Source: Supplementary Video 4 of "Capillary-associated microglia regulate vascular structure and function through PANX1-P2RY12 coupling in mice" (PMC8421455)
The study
The authors use two-photon imaging in living mice to look at microglia, the brain's resident immune cells, and their relation to brain capillaries. They compare microglia whose cell bodies sit on capillaries (capillary-associated) with those lying away from vessels in the brain tissue (parenchymal).

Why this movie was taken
It is part of the comparison of the two groups. An adult CX3CR1-GFP/+ mouse, anaesthetised with isoflurane, is imaged through a cranial window in the cortex. Green is GFP in CX3CR1-expressing cells (microglia); magenta is rhodamine B dye, injected to label the vasculature. A small spot of tissue is injured with the laser (methods: 250 mW for 1 s at 880 nm). Single panel, projected from z-stacks; the methods give one stack per minute at 2 µm steps. No clock or scale bar is visible in the frames supplied, and the time of injury relative to the first frame is not stated.

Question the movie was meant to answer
What do capillary-associated and parenchymal microglia do after a nearby laser injury, and do the two groups behave alike or differently?

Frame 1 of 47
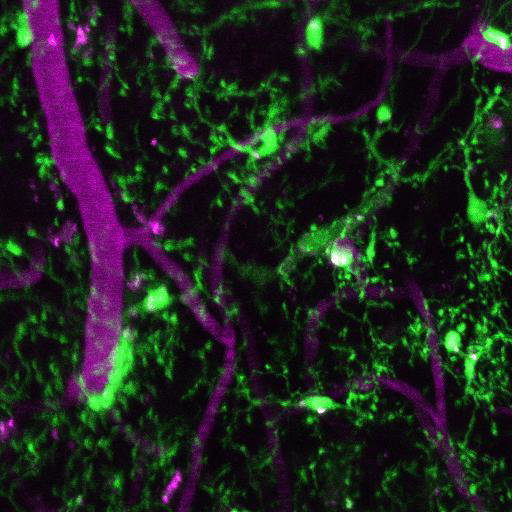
Microglia tile this living cortex among its blood vessels, each holding a cell body in place while fine processes extend and retract to sample the surrounding tissue. One soma sits against a thin capillary branch above the centre and appears capillary-associated. Others, such as the cell near the right edge with a long ascending process, seem parenchymal, although a z-projection can place a cell over a vessel it does not touch. The elongated GFP cell hugging the large vessel is probably a perivascular macrophage, which also expresses CX3CR1.

The laser wound will test whether a capillary position changes a microglial response. In other work, damaged cells release ATP, microglial P2Y12 receptors sense the nucleotide gradient, and processes converge on the lesion within minutes, often while somata stay put.

For now, the microglia look mostly surveillant: their branches spread in many directions and no ring of processes closes on a shared target. Rhodamine B fills continuous vessels without an obvious leak. The network is therefore either uninjured or only just injured. The process-poor area near the centre contains hazy GFP-channel bands and a very bright round body with signal in both channels; these could be vessel-associated cells, autofluorescence or early damage, and one frame cannot tell which.

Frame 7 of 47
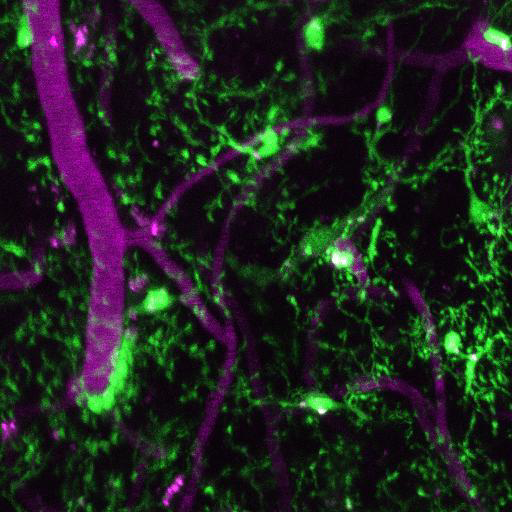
Over these six intervals, about six minutes if each frame is one stack, the microglia keep surveying and show no coordinated injury response. Fine tips extend, retract and bend around the process-poor area near the centre, but they do not advance together on any point, and the gap stays open. The capillary-associated cell above it and the parenchymal cells near the right edge both keep their somata in place and their branches spread, so the two groups do not yet differ visibly. In other work, processes move toward a laser lesion within minutes, so the injury has probably not happened yet, though a weak or delayed response remains possible.

The hazy GFP-channel bands and the bright round body persist with little change, which argues against early, spreading damage. The longer band follows a capillary that fills intermittently with rhodamine signal, favouring a vessel-associated structure. That flicker could reflect slight depth shifts or uneven flow; no dye leak is evident.

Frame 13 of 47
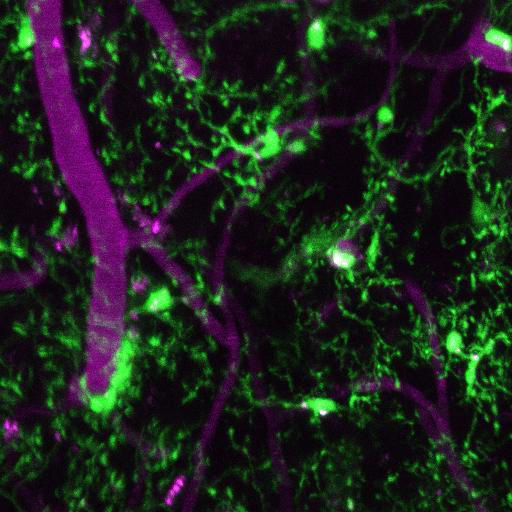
The microglia are still in surveillance, and no injury response has begun. Around the process-poor area near the centre, individual branches remodel independently: a thin curved process on its far side is no longer visible, while a GFP-bright tip beside the capillary below the capillary-associated soma looks fuller. Such local, opposing changes fit actin-driven probing, probably by each branch on its own, rather than a shared attractant such as ATP from damaged cells. Processes do not converge, and both the capillary-associated soma and the parenchymal somata stay in place, so this interval mainly adds to the baseline against which the two groups can be compared.

The capillary next to the bright round body again fades and returns without dye spreading into the tissue. Nearby GFP processes change outline in some of the same frames, which favours small depth shifts over stalled flow. The dimmer parenchymal soma near the right edge may have the same cause. The round body itself persists, giving no sign of a fresh, spreading lesion.

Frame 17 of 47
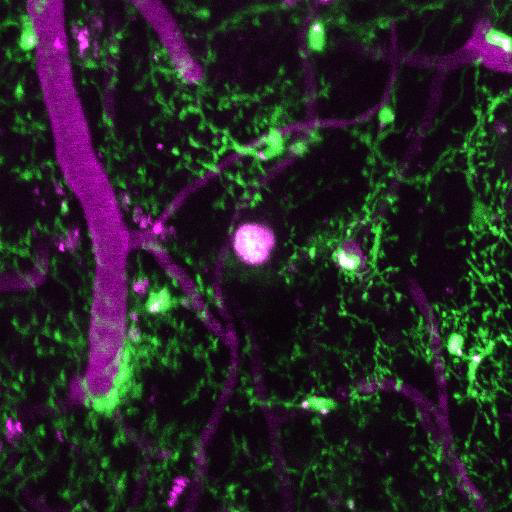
The laser injury has now happened: damaged tissue appears abruptly between frames 16 and 17 as a compact body in the process-poor gap, beside the thin capillary below the capillary-associated microglia. Because it shines in both channels with a sharp edge, it is probably autofluorescent, heat-coagulated tissue rather than GFP cells or a spreading dye leak; other laser injuries also leave an autofluorescent core [PMC7769883]. All vessels brighten together at this step, so imaging was probably paused and restarted, and the time since injury is uncertain.

The tissue itself begins to give way: the older bright body is already displaced away from the wound, as local swelling would do. Microglia are at most beginning to respond. The lower branches of the capillary-associated cell end in short, rounded tips near the wound, while fine processes between the lesion and the older body have faded. This could be early sensing of ATP, direct damage or displacement. No ring surrounds the lesion, and somata of both groups hold position. The capillary beside the lesion does not share the general brightening, so its flow may be reduced, though its earlier flicker leaves that uncertain.

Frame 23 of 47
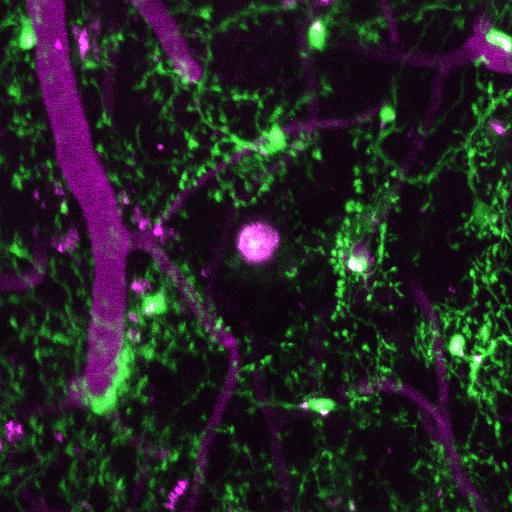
The wound first empties of microglial processes and then draws a directed response. Up to about frame 20, the fine branches around the lesion disappear and the process-poor zone widens, while GFP signal rises just outside it. The tissue swells or is pushed aside at the same time: the older bright body lies nearly a third of a lesion width farther out than before injury, and the capillary-associated soma is nudged away too. The clearing is therefore probably part displacement and part retraction or damage; tissue deformation soon after ablation is known from other work [PMC7769883].

From about frame 21 the microglia rebuild at the edge of this zone as bulbous tips facing the wound. A row assembles between the lesion and the older bright body, while others line an arc below the capillary-associated soma and the capillaries on the far side. In other work, ATP from damaged cells acts through P2Y12 to direct processes this way [PMC6513965], and probably does here.

The capillary-associated cell and probably parenchymal neighbours both contribute, so the groups look alike so far. The lesion does not spread. Rhodamine signal fades in thin capillaries beside it without leaking, perhaps from blocked flow, though a depth shift remains possible.

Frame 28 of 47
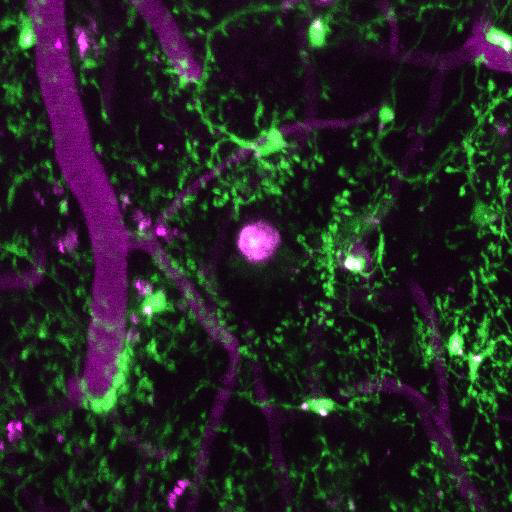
Microglia are now closing in on the wound: the loose front moves inward as processes extend toward the lesion while somata stay in place. Tips below the capillary-associated cell fill in and, from about frame 26, one process points straight at the lesion. The row beside the older bright body shifts toward the wound and sends a leading tip ahead of it. Along the capillary on the opposite side, more bulbs appear on the wall facing the wound, and tips on the far side form an arc. Advance from several directions favours a chemoattractant spreading from the lesion, probably ATP, over a depth shift.

The capillary-associated cell's outward branches look sparser, perhaps because it redirects membrane and cytoskeleton toward the wound. Parenchymal cells probably supply much of the remaining front, though the parent cells of many tips cannot be traced. Both groups thus still appear to respond alike. The lesion does not grow and dye does not leak; a dim rhodamine trace persists in the capillary beside it.

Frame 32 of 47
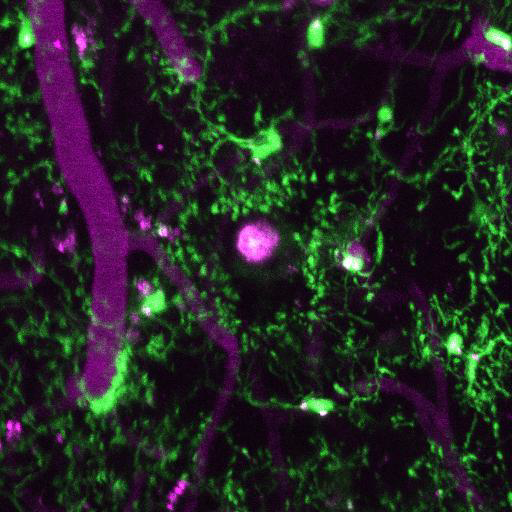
The microglia keep advancing, and their separate tips now move as a denser, more even front. Below the capillary-associated soma, the process that had led barely gains ground while neighbouring bulbs catch up, packing into a band near the lesion's edge. The space behind them clears, leaving thin strands toward the soma, as expected if existing branches carry their bulbous ends forward. Bulbs along the capillary on the opposite side spread off it into the gap, the row beside the older bright body edges inward, and the far arc still lags.

The capillary-associated cell's side is closest to closing, but it also began near the wound, so this does not show a faster response. Its soma starts to lean: the wound-facing corner grows from about frame 30 and the cell body edges toward the lesion, perhaps polarising or pulled by its own processes. Parenchymal cells probably supply other sectors, and their identifiable somata stay put.

The capillary beneath the capillary-associated soma loses rhodamine signal in one step at frame 30, on both sides of the soma. A depth shift or a stall of flow along that capillary could each do this; no dye leaks and the lesion does not grow.

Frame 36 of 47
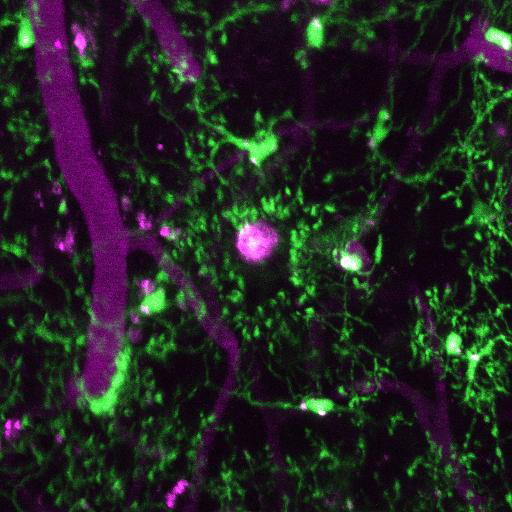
Microglia on the capillary-associated cell's side now appear to reach the wound. Their packed bulbs advance steadily and meet the lesion's near edge at about frames 34–35; by frame 36, GFP signal overlaps that edge, although in a projection some tips could lie above or below it. Only thin strands remain between the band and the soma. That soma creeps toward the wound as its wound-facing corner sharpens, but the tips travel much farther, so process extension still delivers the response.

A second, rounded soma farther along the same capillary also begins to move. From about frame 33 a second lobe swells on its wound-facing side and the cell body lengthens into it, as in soma translocation along a leading process. Nearby processes keep their outlines, which argues against a simple depth shift.

The other sectors also close in. The row beside the older bright body tightens into a column nearer the lesion, bulbs leave the opposite capillary, and the far arc, still last, moves into the gap with elongated tips pointing inward. A lasting attractant gradient, probably ATP, would explain this. Parenchymal cells thus probably extend processes in the same way.

Rhodamine flickers back only faintly in the capillary beneath the capillary-associated soma, so reduced flow remains possible. The lesion does not enlarge.

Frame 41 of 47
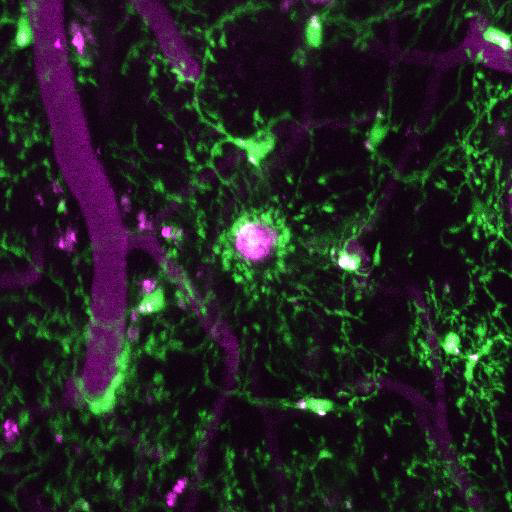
Microglia have now nearly encircled the wound, with the separate fronts merging into one ring. The capillary-associated cell's side was already in contact and now mainly thickens, its GFP signal overlapping more of the lesion's edge. The other sectors catch up: the column beside the older bright body closes in mostly between frames 38 and 40, bulbs from the opposite capillary pack against the wound by frame 41, and the far arc crosses the widest gap, though it is still loosest. The fronts advance at broadly similar rates, about a tenth of the lesion's width per frame, which supports starting distance rather than capillary position as the main cause of arrival time.

Thin strands trail outward from the ring. Two somata on the capillary above the wound have also shifted: the capillary-associated one is now triangular, pointing at the lesion, and the rounded one farther along has moved most of its body into the wound-facing lobe, about one soma width from where it sat. Other somata, including one nearer the wound than the second, hold position. Parenchymal cells near the right edge keep bushy arbors, perhaps because the attractant is weak there. Most tips cannot be traced to a soma. In other work, such a ring helps contain damage; here the lesion does not enlarge, but it was already stable beforehand.

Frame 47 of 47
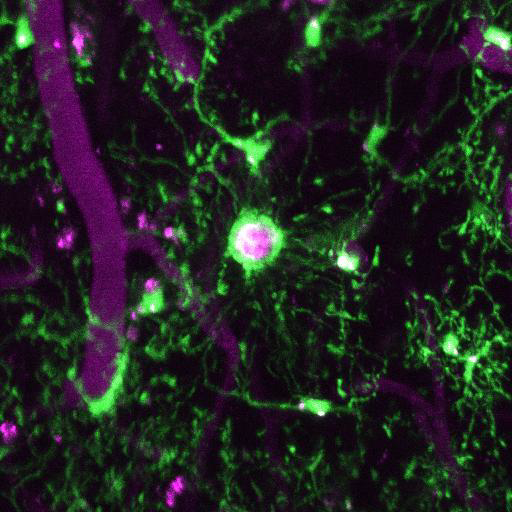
The microglia have sealed the wound in projection: separate bulbous tips close up into a continuous GFP-bright shell, and the far arc, last as before, joins by about frame 44. That is roughly 27 minutes after the lesion first appears if frames are one minute apart, close to the 20–30 minutes reported for convergence on other laser wounds [PMC7769883]. The change then slows. The shell becomes smoother and overlaps the lesion's outer rim, probably as flattened tips spread over its surface, while a few late processes still arrive on the far side. Inward movement probably stops because the tips meet the damaged tissue and one another.

Thin strands now converge on the shell from several directions. The capillary-associated cell has lost more than half of its outward arbor since injury, whereas a distant parenchymal arbor is unchanged, so this cell has redirected its branches rather than only adding new ones. Its soma stays triangular and displaced toward the wound, and the second soma on that capillary stays elongated, but neither travels to the lesion; containment came from process extension.

Both groups probably responded alike in their processes, with arrival order following distance. One wound with few identifiable cells cannot exclude subtler differences. The lesion remains stable without visible dye leakage, but engulfment is not shown.

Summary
Microglia survey the cortex with motile branches while their somata hold territory, and they redirect those branches when nearby tissue is damaged. During frames 1–16 they probed independently, with no shared target. The laser lesion appeared between frames 16 and 17, probably across a pause in imaging. Until about frame 20 the surrounding tissue was pushed outward and fine processes near the wound disappeared. By frame 23, about 6 minutes after the lesion first appears if frames are one minute apart, bulbous tips had assembled facing it. The front moved inward at about a tenth of the lesion's width per frame, met the near edge at about 34–36, and nearly encircled the wound by 41. The far side joined at about 44, and by 47 a continuous GFP-bright shell overlapped the lesion's rim, with thin strands converging on it. Processes did the work; two somata shifted, but none reached the wound. In other work, P2Y12 is needed for processes to converge on a laser wound [PMC7769883], and ATP acting on it is probably the signal here. The shell presumably contains damage, although the lesion was not growing beforehand.

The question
The movie answers this partly. It clearly shows what nearby microglia do: they extend processes and wrap the wound (frames 21–47, clearest at 28, 36 and 47). The capillary-associated cell takes part, turning its branches toward the lesion and losing more than half of its outward arbor. Other sectors, probably supplied largely by parenchymal microglia, advance at broadly similar rates, so I see no difference between the groups in process response. The capillary-associated side arrived first, but started close. The only somata seen to shift clearly sit on one capillary, a possible difference. One wound, few identifiable cells and mostly untraceable tips cannot establish equal speed or contribution, and projection leaves some vessel contacts uncertain.

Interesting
First, two somata on the capillary above the wound move. The capillary-associated soma turns triangular from about frame 30 and by 47 has shifted by over half its width, swinging into line with the lesion. A rounded soma farther along pours most of its body into a wound-facing lobe between about frames 33 and 38, moving about one soma width. Another soma beside the large vessel, nearer the wound than the second, does not follow. Process tension, early migration or release from the capillary could explain it; swelling that relaxes accounts for only a small part. In other work, some microglia migrate toward laser lesions over hours to days [PMC13476746]. Confidence in the movement is fairly high, in a link to capillary position low; 3D tracking of many cells of both groups at matched distances, with myosin inhibition, would test it.

Second, the capillary beneath that soma loses about half its rhodamine signal in one step at frame 30 and does not recover, more than the gradual dye loss in the large vessel explains. Stalled perfusion is possible, but depth drift is at least as likely. Confidence is low; line-scan flow measurements with full z-stacks would decide.

Third, clearing precedes convergence: processes near the wound vanish within about three frames and the front forms outside the cleared zone. Tissue swelling, heat damage to fine branches or active withdrawal could each contribute. Confidence in the clearing is high, in its cause low; a label for neurons or matrix imaged alongside the microglia would separate displacement from retraction.

